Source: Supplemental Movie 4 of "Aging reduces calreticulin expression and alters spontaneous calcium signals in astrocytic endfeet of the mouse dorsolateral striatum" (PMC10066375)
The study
The authors image spontaneous calcium signals in astrocytic endfeet, the astrocyte compartments that ensheathe blood vessels, in acute brain slices from young (3–4 months), middle-aged (12–15 months) and aging (20–30 months) C57BL/6J mice, and compare the age groups.

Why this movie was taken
It accompanies the analysis of event direction with AQuA, an event-detection program. Astrocytes express the membrane-targeted calcium sensor Lck-GCaMP6f (most likely the grey channel; brighter when calcium rises). Red is the blood vessel, labelled with DyLight 594 tomato lectin. For this analysis, videos were cropped around a vessel and rotated so that it lies horizontally. Any other colours that appear may be AQuA event overlays; this is unsure. The caption does not give the mouse's age or the bath condition. Single panel, confocal, 1 frame per second, clock 0 to 299 s. Scale bar 10 µm.

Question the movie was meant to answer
Where do calcium signals occur relative to the vessel, and do they stay in place or spread, and if so in which direction?

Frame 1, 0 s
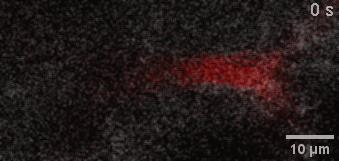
The movie follows astrocytes around a small striatal vessel. Their endfeet form a nearly continuous sleeve on the vessel wall, while finer processes fill the surrounding neuropil and contact synapses. In other work, endfoot calcium rises through IP3-receptor store release and entry across the plasma membrane, and it can influence vessel tone, potassium handling and metabolic supply. Lck tethers GCaMP6f to the plasma membrane, so the sensor reports calcium just beneath it, including in processes too thin to resolve. In a slice the vessel has no blood flow or normal pressure, so spontaneous events should mostly reflect the astrocytes and local tissue activity. The experiment asks whether such events stay in one endfoot domain, run along the vessel, or pass between endfoot and neuropil.

At 0 s the astrocytes look near rest, with GCaMP signal dim and patchy and no discrete bright event. Lectin marks a vessel about 6–7 µm wide, capillary-sized, which appears to fork at one end; at the other its label fades, probably because the vessel leaves the focal plane. Slightly stronger GCaMP signal borders one side of the vessel near the fork, probably endfoot membrane, but one frame cannot separate dense membrane from raised calcium.

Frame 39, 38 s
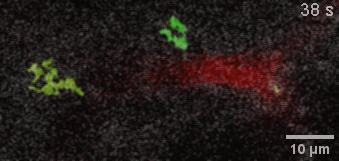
The astrocyte sheath at the vessel fork raises calcium in two stages: a local rise that stays put, then a jump along the wall. The marked regions are probably AQuA detections, so they show where calcium rose rather than how strongly. Small spots along one branch at 3 s precede a focus about 5 by 8 µm on the branch side of the fork, which holds its place from 5 to 12 s. Within the next second activity crosses the fork and lines both walls, reaching about 15 µm along one. Such a jump suggests that release sites, probably IP3 receptors, cross threshold nearly together across a sheet-like endfoot, though the movie does not test this. Marked areas over the lumen are probably endfoot membrane above or below it.

From 19 s the active area breaks up and draws in to the fork; branch-side calcium rises again near 28 s, and marks end by 36 s. A neuropil patch from 12 s precedes activity closer to the vessel's faded end at 17–19 s, either inward spread or separate events. Two remote patches, starting as spots at 34 and 36 s, broaden in place by 38 s, suggesting independent microdomains. The lectin image is one still picture repeated in every frame, so the movie cannot show dilation or constriction.

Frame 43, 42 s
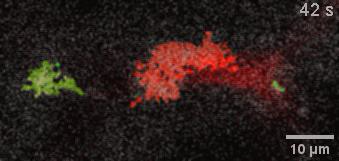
A second endfoot domain, on the dimly labelled stretch of vessel, now generates a larger event that is just as abrupt. It is absent at 40 s, covers about 10 µm across the vessel at 41 s, and by 42 s extends roughly another 10 µm along one wall toward the fork, while its opposite edge barely moves. GCaMP itself brightens in the same order, about a second later on the fork side. This is the reverse of the fork event, which jumped along the walls away from the fork, at a similar apparent speed. A small neuropil spot seen at 41 s becomes part of the active area a second later, so separate foci probably rise and merge, which would make a single-wave speed an overestimate. Synchronized store release across one endfoot could explain this, as could coupled neighbours.

The nearby neuropil patch shrinks at 41 s and is no longer marked separately at 42 s. Because it preceded the endfoot event, its independence is less certain than I suggested, though timing alone does not show triggering. The distant patch fills in without travelling, and the fork stays weakly active.

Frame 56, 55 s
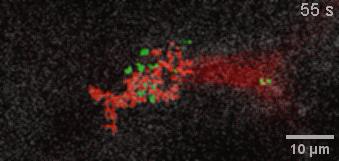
The second endfoot event peaks, then recovers on its fork side while calcium newly rises at its opposite end. From 42 to 46 s the active area holds its reach along the wall, adding short outgrowths into neighbouring neuropil that probably follow fine processes. It then becomes patchy, as expected when calcium nears the detection threshold, and the arm toward the fork thins by 51 s and is gone by 53 s. Pumps and store refilling probably drive this recovery.

Between 52 and 55 s a narrow branch extends about 7 µm away from the fork, near the vessel's faded stretch, and splits, one arm pointing into neuropil. It retraces much of the process that was active around 19–27 s, so this is probably a fixed astrocyte process and not a newly reached site. At roughly 2 µm/s, it suggests delayed recruitment of that process or a coupled neighbour, so the event spreads both ways, but at different times.

The distant patch shrinks in place and is gone by 48 s, supporting a local microdomain, while weak activity persists at the fork.

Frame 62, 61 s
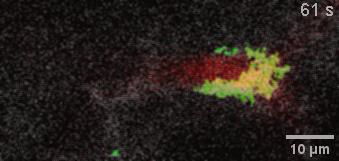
The endfoot domain at the fork fires again, once more almost all at once, while the second event winds down. A small active spot sits on the branch side of the fork from 57 to 59 s, within the area of the focus that came before the first event. At 60 s activity crosses the fork and extends along one wall, spanning about 20 µm, and by 61 s it adds a separate patch on the opposite wall. Both fork events therefore show a small, quiet start and then a jump along the walls within a second. Calcium probably crosses threshold nearly together across the endfoot, perhaps because its release sites are sensitised, rather than travelling as a slow wave.

The second event first loses its fork-side edge, leaving a gap before the new event. This favours separate domains, though coupling could still link them. Its process into neuropil fills out by 56 s and stays active through 60 s. All its marks vanish at 61 s, probably where detection ended, since faint GCaMP signal still outlines the branches.

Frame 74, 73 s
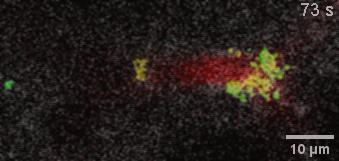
The fork endfoot holds its calcium rise for about 5 s, then recovers from the outside in. Activity keeps its full reach until 65 s and becomes perforated by 67–69 s. The arm along the wall thins and breaks up with its tip still active at 71 s, then loses its outer 6–7 µm by 73 s. This looks like clearance falling below threshold at scattered sites, rather than a wave retreating, with calcium lasting longest at the fork, where both events began. One side of the fork fills in again at 71 s, possibly a local second release.

Small spots flicker along the second event's former process between 63 and 69 s, lastly nearer the wall, then disappear. They support the earlier reading that detection ended before that branch fully recovered. At 73 s a new band, about 3 by 5 µm, crosses the faded vessel stretch, probably renewed activity in that endfoot domain. Brief patches elsewhere stay in place.

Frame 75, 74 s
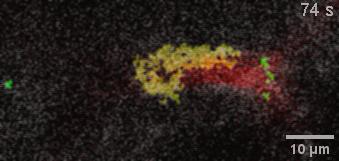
The endfoot domain on the faded vessel stretch fires again, confirming that the band at 73 s was the start of renewed activity there. Within one second calcium rises along about 20 µm of one wall toward the fork, while a shorter arm, about 7 µm long, follows the opposite wall. The edge away from the fork stays put, as in this domain's event at 41–42 s, so the start site looks similar. GCaMP brightens almost together along the whole wall, however, so the direction is weaker evidence than the first marked band suggests.

An apparent speed near 20 µm/s is fast for a single diffusion-driven calcium wave. Release sites along the endfoot probably cross threshold almost together; small spots already active at 73 s, near where the long arm now ends, could be early foci or fork remnants.

The fork falls to a few spots, at least partly through detection ending, and a gap of about 4 µm separates them from the new event. Shared tissue drive or weak coupling remains possible. A remote spot stays in place.

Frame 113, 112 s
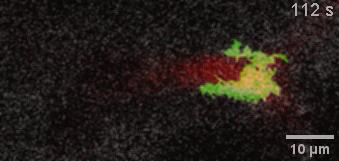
The endfoot domain on the faded vessel stretch completes one event and then fires again as a visible spread, before the fork endfoot fires alone. The first event keeps its reach along the wall and an outgrowth about 4 µm into neuropil through 81 s, and its marks end by 82 s. At 93 s calcium rises on the opposite wall, in a patch about 11 µm long. It crosses the vessel by 95 s and runs along the other wall toward the fork by 96 s, roughly 6 µm/s. That suits a regenerative wave through the endfoot or coupled neighbours better than simultaneous release, so this domain can start elsewhere and fill more slowly while using nearly the same territory. By 104 s it has cleared.

The fork shows no comparable activity during this. At 111 s GCaMP brightens in an unmarked streak across the vessel near the fork, and at 112 s calcium spans about 18 µm along both walls while the other domain is quiet. This strengthens the case for separately triggered domains, though a delayed influence remains possible. A remote patch about 10 µm wide, active from 78 to 85 s, lies where one fired at 34–46 s, suggesting a recurrent microdomain.

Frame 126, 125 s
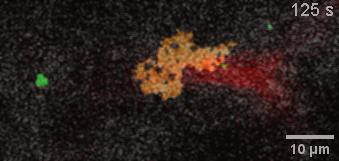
The fork endfoot completes its third large event, and within seconds the endfoot on the faded vessel stretch fires again, this time from its fork side. At the fork, calcium fills in about 2 µm toward the branches by 114 s, holds through 118 s, then loses its outer edges by 121 s. Only a spot remains marked at 123 s, but GCaMP along the walls is still bright and keeps dimming, so calcium stays slightly raised below detection.

At 124 s the other domain's calcium rises first along the wall nearest the fork. By 125 s the event spans about 20 µm, adding the far edge, the opposite wall and an outgrowth some 5 µm into neuropil. The territory is the familiar one, but the order is the reverse of 93–96 s, so this endfoot has no single start site.

Its tip abuts wall used by the fork event at 112 s, with almost no overlap. A start beside a fork that had not fully recovered makes handover through coupling plausible, yet the 73–74 s event began at the far end and the 93–96 s event had no such lead-in. Remote spots stay local.

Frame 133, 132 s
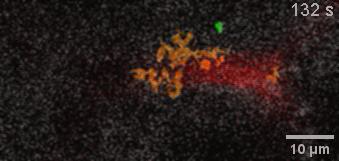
The endfoot on the faded vessel stretch holds its calcium rise for about 3 s, then recovers across its whole territory at once. Its footprint barely changes from 125 to 128 s, so whatever sustains calcium, probably continued release or entry, roughly balances clearance. By 130 s gaps open between its lobes, and by 132 s only a lacework remains, still reaching both walls and the neuropil outgrowth. Pumps thus seem to act everywhere in parallel, with no wave retreating to an origin as at the fork.

Beside the neuropil outgrowth, a small patch appears at 128 s and another about 3 µm farther out by 130 s. The nearer is gone by 132 s while the farther persists, which could mean outward recruitment along a fine process or two independent microdomains.

A spot reappears at the fork by 129–130 s and grows to about 3 µm by 132 s, some 9 µm from the fading event, suggesting local release rather than continuous spread.

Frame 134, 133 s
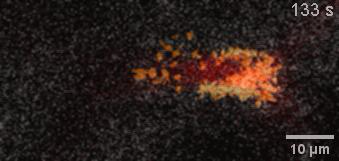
The fork endfoot fires its fourth large event, 21 s after the third began, whereas its earlier large events were roughly 50 s apart. The small spot building there since 129–130 s gives way within one second to calcium along about 17 µm of both walls and across the vessel near the fork. A similar spot preceded the 60 s event, so a local focus probably helps bring a primed endfoot to threshold. Such a jump fits near-synchronous IP3-receptor release better than a slow wave. GCaMP also looks brighter along both walls, supporting a real rise in endfoot membrane.

Meanwhile the other domain keeps recovering, its lacework reduced to scattered spots. The new activity overlaps a few square micrometres of wall that the fading event's tip occupied at 132 s, more than the bare contact seen at 125 s. This suggests that the endfeet interdigitate or couple there and makes continuous spread harder to exclude than I implied. The small neuropil patch ends without spreading.

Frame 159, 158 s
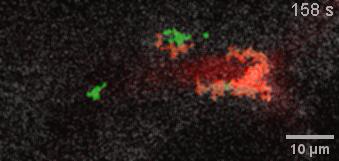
The fork endfoot completes its fourth large event and fires a fifth about 20 s after the fourth began, so its firing stays faster than earlier in the movie. Calcium holds through 137 s, and by 141 s the arm on one wall has shrunk toward the fork while the other stays active; marks are gone by 145 s, with GCaMP still slightly raised. At 152 s the fork is quiet. Within the next second calcium rises across it and along about 13 µm of that persistent wall, and only near the fork on the opposite one by 154 s. No focus is marked just before, and GCaMP shows no build-up there, which weakens my idea that a visible local spot primes each event.

The unmarked stretch of the opposite wall is not silent: GCaMP there is modestly raised from about 147 s, so calcium probably rose below detection. Neuropil beside the other endfoot is active from 145 s. From 156 s a patch joins it, growing toward the vessel by 158 s within that endfoot's former outgrowth. This may be renewed activity there, arising apart from the marked fork event.

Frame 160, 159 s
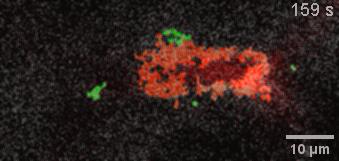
The endfoot on the faded vessel stretch fires again, confirming that the patch beside the neuropil at 156–158 s was its start, and for the first time it is strongly active while the fork endfoot is still near its peak. Within one second calcium crosses the vessel to the opposite wall, over an area about 12 by 10 µm. An arm along one wall meets the fork event, while a gap of about 2 µm remains on the other.

The fork's own footprint barely changes, so the other domain seems to fill the gap. The wall now bridged had only a modest rise during the fork event and now reaches full brightness, so incomplete recovery there is unlikely; that stretch was able to respond, or belongs partly to the other endfoot.

This endfoot last fired about 35 s earlier, so it was probably recovered and excitable. Either the fork or the adjoining neuropil, active since 145 s, could have triggered it; the start beside the neuropil favours the latter, and GCaMP rises there before it rises on the vessel.

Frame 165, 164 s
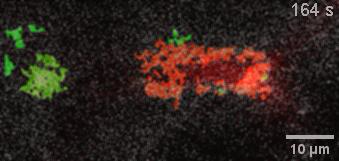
The two active endfoot domains hold their joint calcium rise for a few seconds, then begin to recover in place, while a remote astrocyte territory fires far from both. The combined footprint keeps its reach, but by 164 s holes widen across the faded-stretch domain and activity on one wall breaks into fragments. The fork remains densely active about 11 s after its event began, again recovering last, perhaps through stronger or longer release there. Scattered gaps again suggest parallel clearance rather than a retreating wave.

At 164 s a patch about 10 µm across appears within one second, roughly 14 µm beyond the endfoot event. It covers the site active at 34–46 and 78–85 s, so it is a third domain that fires repeatedly. No active bridge links it to the endfeet: a small patch between them vanished by 161 s. Smaller foci nearby, active from 162 s, could reflect shared local drive. The patch is probably a neuropil microdomain, though it lies near the vessel's projected course and could be an endfoot on an out-of-focus stretch.

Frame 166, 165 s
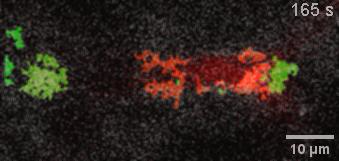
The endfoot sheath on the branch side of the fork fires while the joint event behind it breaks up. Within one second calcium rises over a patch about 6 by 7 µm, directly against the still-dense fork event and farther toward the branches than that event reached at 164 s. The patch covers the site that was active alone at 5–12 s, before the first fork event, so here the order is reversed: the fork leads and this sheath follows. AQuA appears to mark it as a separate event, but the shared edge makes delayed recruitment by the fork plausible, through coupling or local IP3 spread. Independent release in a neighbouring endfoot would look the same.

Along one wall, about 9 µm of activity between the two domains disappears at once, although faint GCaMP signal still lines it. Calcium there probably slipped below detection together, rather than a wave withdrawing. The faded-stretch endfoot thins to a lacework and its neuropil outgrowth clears, while the fork again recovers last. The distant patch neither spreads nor shrinks, which supports a local microdomain.

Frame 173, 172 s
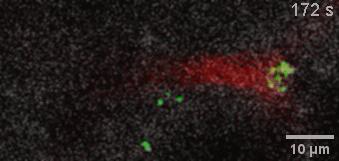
Both large endfoot events end, and the branch-side sheath recruited at 165 s now stays active longest. Calcium on the faded stretch falls below threshold by 166 s. The fork's dense footprint disappears between 166 and 167 s, too abruptly to read as physical clearance alone: GCaMP there dims smoothly through this moment and is still raised, so AQuA probably ended the event or reassigned its edge, since the branch-side patch extends about 1 µm into that wall. My view that the fork recovers last therefore needs extending to this adjoining sheath. The patch does not travel along the branches and becomes perforated by 172 s, favouring limited recruitment that clears in place.

The distant patch holds its roughly 10 µm footprint through 168 s, breaks into fragments by 170 s and is gone at 171 s, again behaving as a local microdomain. A small focus persists in the faded-stretch domain's former territory from 167 s, with three spots there at 172 s, probably residual or renewed local release.

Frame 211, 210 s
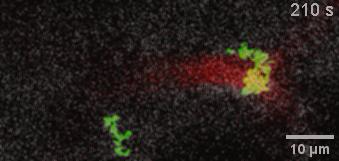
The fork endfoot rests for about half a minute, then fires its sixth large event, while the endfoot on the faded stretch stays nearly silent. The branch-side sheath shrinks to two spots by 178 s. From 185 to 197 s one or a few small spots come and go at the fork, and GCaMP there climbs slowly from about 192 s, probably calcium rising below detection. This partly revives the local-focus idea. At 200 s calcium covers the fork and one wall; a second later it reaches about 16 µm along the opposite wall, so the endfoot fills in an order, over one to two seconds. At 210 s the longer arm's marks end together while the fork and other wall stay active, and all marks are gone at 211 s with GCaMP still raised.

The fork's onset comes 47 s after the fifth event's, close to the early spacing, so its interval varies and does not simply shorten. The faded-stretch domain shows only spots beside its wall, supporting separate triggering. The recurrent remote patch, about 10 µm wide, fires again from 198 to 205 s, just before the fork. A branched neuropil patch appears elsewhere from 208 s; nothing visibly links them.

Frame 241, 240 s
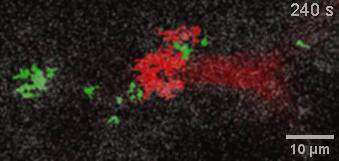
The fork endfoot fires its seventh large event, this time as a visible spread, and then the endfoot on the faded stretch fires after more than a minute of near silence. Neuropil activity reaches toward the vessel's faded end by 213–215 s, along the process seen at 19–27 and 54–60 s, but persists through 225 s without igniting that endfoot, so nearby activity alone is not enough. At the fork a small focus at 224 s becomes a patch about 7 µm wide at 225 s, lines both walls near the fork at 226 s and reaches roughly 17 µm along one at 227 s. This advance of several micrometres per second suits a regenerative wave. Marks hold through 235 s and end at 236 s. The start came 24 s after the previous one, so the spacing is irregular.

At 235 s a new neuropil patch lies a few micrometres off one wall. It grows toward the vessel by 239 s, when a small focus also appears on the opposite wall, and by 240 s an area about 11 µm across covers the faded stretch. The order fits inward spread through a connected process, although separate foci merging, a shared drive or coupling from the fork remains possible. The recurrent remote patch also fires from 237 s.

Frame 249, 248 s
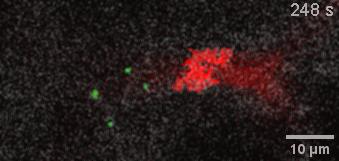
The endfoot on the faded vessel stretch turns its rise into spread along the vessel toward the fork, then loses activity first where it began. The adjoining neuropil patch has largely cleared by 241 s. By 243 s calcium has advanced roughly 9 µm along the sheath on both sides of the vessel; GCaMP on the fork side brightens about two seconds after the faded stretch, an apparent 4–5 µm/s. This fits the neuropil-to-vessel-to-fork order I suggested, through regenerative IP3-receptor release or coupling, though the marked area itself steps forward within one second.

The combined footprint, about 21 µm long, holds through 247 s, while GCaMP beneath the marks dims from 245 s, so recovery had begun. At 248 s the starting half vanishes together, leaving about 12 µm nearer the fork. Detection ending probably sharpens this step, but each half stays marked for 7–8 s, so recovery seems to follow the order of onset. It is the reverse of this endfoot's 51–53 s recovery, when the fork side cleared first.

The fork itself stays silent, perhaps still refractory. The remote patch ends by 243 s without travelling.

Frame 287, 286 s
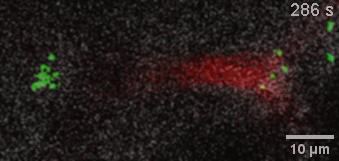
The endfoot on the faded vessel stretch recovers, rests and then fires from its fork side, while the fork manages only small events on its branch side. As the last of the earlier activity fades at 249 s, a patch about 8 µm wide appears on the branch side and holds its place until 255 s without advancing along the walls. It matches the site active at 5–12 and 165–173 s. Partial recovery of the fork endfoot may explain why local release fails to recruit it, rather than the full refractoriness I suggested.

The branch side becomes active again from 275 s. At 276 s spots lie at both ends of the adjoining wall stretch; by 277 s calcium fills about 16 µm of that wall, brightening first near the fork, and by 278 s it covers the neuropil outgrowth and the opposite wall, spanning about 24 µm. The apparent speed away from the fork is near 8 µm/s, as in the 124–125 s event. Branch-side activity could have handed it on, or both share a drive. The event clears by 285 s. A neuropil spot from 273 s stays about 5 µm away.

The recurrent remote patch is active at 261–267 s and again, smaller, at 280–286 s.

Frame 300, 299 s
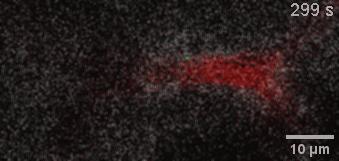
The fork endfoot fires its eighth large event after about a minute without one, and calcium then travels along the sheath into the faded stretch, whose endfoot lights up almost fully. A small focus at the fork at 287 s becomes, by 288 s, activity that crosses it and lines about 12 µm of both walls. One wall gains about 6 µm at 289 s. From 291 s GCaMP brightens along both walls far beyond the marks and by 294 s covers the faded-stretch territory, roughly 15 µm in 3 s, or about 5 µm/s. This is the movie's clearest passage from the fork to its neighbour, by regenerative spread, coupling or closely timed release.

AQuA marks only patches there, probably because detection fails near the end of the recording; GCaMP rises about as much as in that endfoot's event at 277–280 s. Firing again some 14 s later argues against a long refractory period.

From 296 to 299 s the fork clears first, while GCaMP on the faded stretch is still raised when the movie ends, so my rule that the fork recovers last does not always hold. The recurrent remote patch has faded without travelling.

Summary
Astrocytic endfeet on this capillary-sized vessel behave as repeatedly excitable calcium compartments that reuse their territories but not always the same start or direction. The fork endfoot fires eight large events, beginning near 13, 60, 112, 133, 153, 200, 224 and 288 s. Its neighbour on the faded vessel stretch also fires eight, near 41, 73, 93, 124, 159, 240, 277 and 291 s; the last is bright in GCaMP but barely marked. Most cover 10–24 µm within one to four seconds, then clear by scattered fading. A small branch-side sheath is active alone at 5–12 s and 249–255 s, and just after the fork at 165–173 s. A remote domain beyond the faded end fires seven times in one place.

IP3-receptor store release with pump clearance probably drives this, though this movie does not test it. In single companion recordings of the same study, activity near vessels fell after cyclopiazonic acid, which empties stores, and less after calcium removal, so both sources may contribute. The lectin image is one still picture, so vessel diameter cannot be judged.

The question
The movie answers partly. Large events occur mainly on the vessel wall; smaller ones occur in neuropil and stay in place (164–170 s), though the remote domain could lie on an out-of-focus vessel. Endfoot events often extend along the vessel, in either direction: away from the fork (13, 124–125, 276–278, 288–294 s) or toward it (41–42, 93–96, 240–243 s). Some fill within a second (60, 133 s); others advance at about 4–8 µm/s (93–96, 240–243, 276–278, 288–294 s). Some reach into neuropil (52–55, 75–81 s). Inward spread is suggested at 156–159 and 235–240 s but not proven.

True direction stays uncertain: one frame per second is slow for these jumps, detections may merge, split or miss events, and one plane hides connections. A single vessel cannot address age.

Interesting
1. The two large domains often fire alone, but meet at 159 s, and calcium passes from fork to neighbour at 288–294 s. They may be separate endfeet coupled weakly; astrocyte endfeet are joined by connexin 43 and 30 gap junctions (PMC8692511). I am moderately sure they are distinct. Sparse labelling would show their borders; gap-junction block or focal IP3 uncaging would test coupling.

2. Fork events come about 20 to 64 s apart, and branch-side activity at 249–255 s fails to recruit the walls, although the neighbour refires within about 14 s at the end. Recovery of stores or IP3 receptors may set excitability, but variable local input could too. In cortical astrocytes in vivo, local calcium becomes cell-wide only past a spatial threshold, and that surge needs type-2 IP3 receptors (PMC11649242); a similar rule within an endfoot is a guess. My confidence is low to moderate. Paired uncaging, ER calcium imaging and IP3R2 deletion would separate these.

3. Neuropil activity precedes endfoot firing at 156–159 and 235–240 s, yet fails to ignite it at 213–225 s. Fine processes may trigger endfeet only when those are ready, or this may be coincidence. Calcium hot spots that spread regionally within endfeet are known from awake mice (PMC7758506). My confidence is low. Shuffled-timing statistics across many vessels, fast volumetric imaging and focal stimulation of neuropil, with and without tetrodotoxin, would test this.

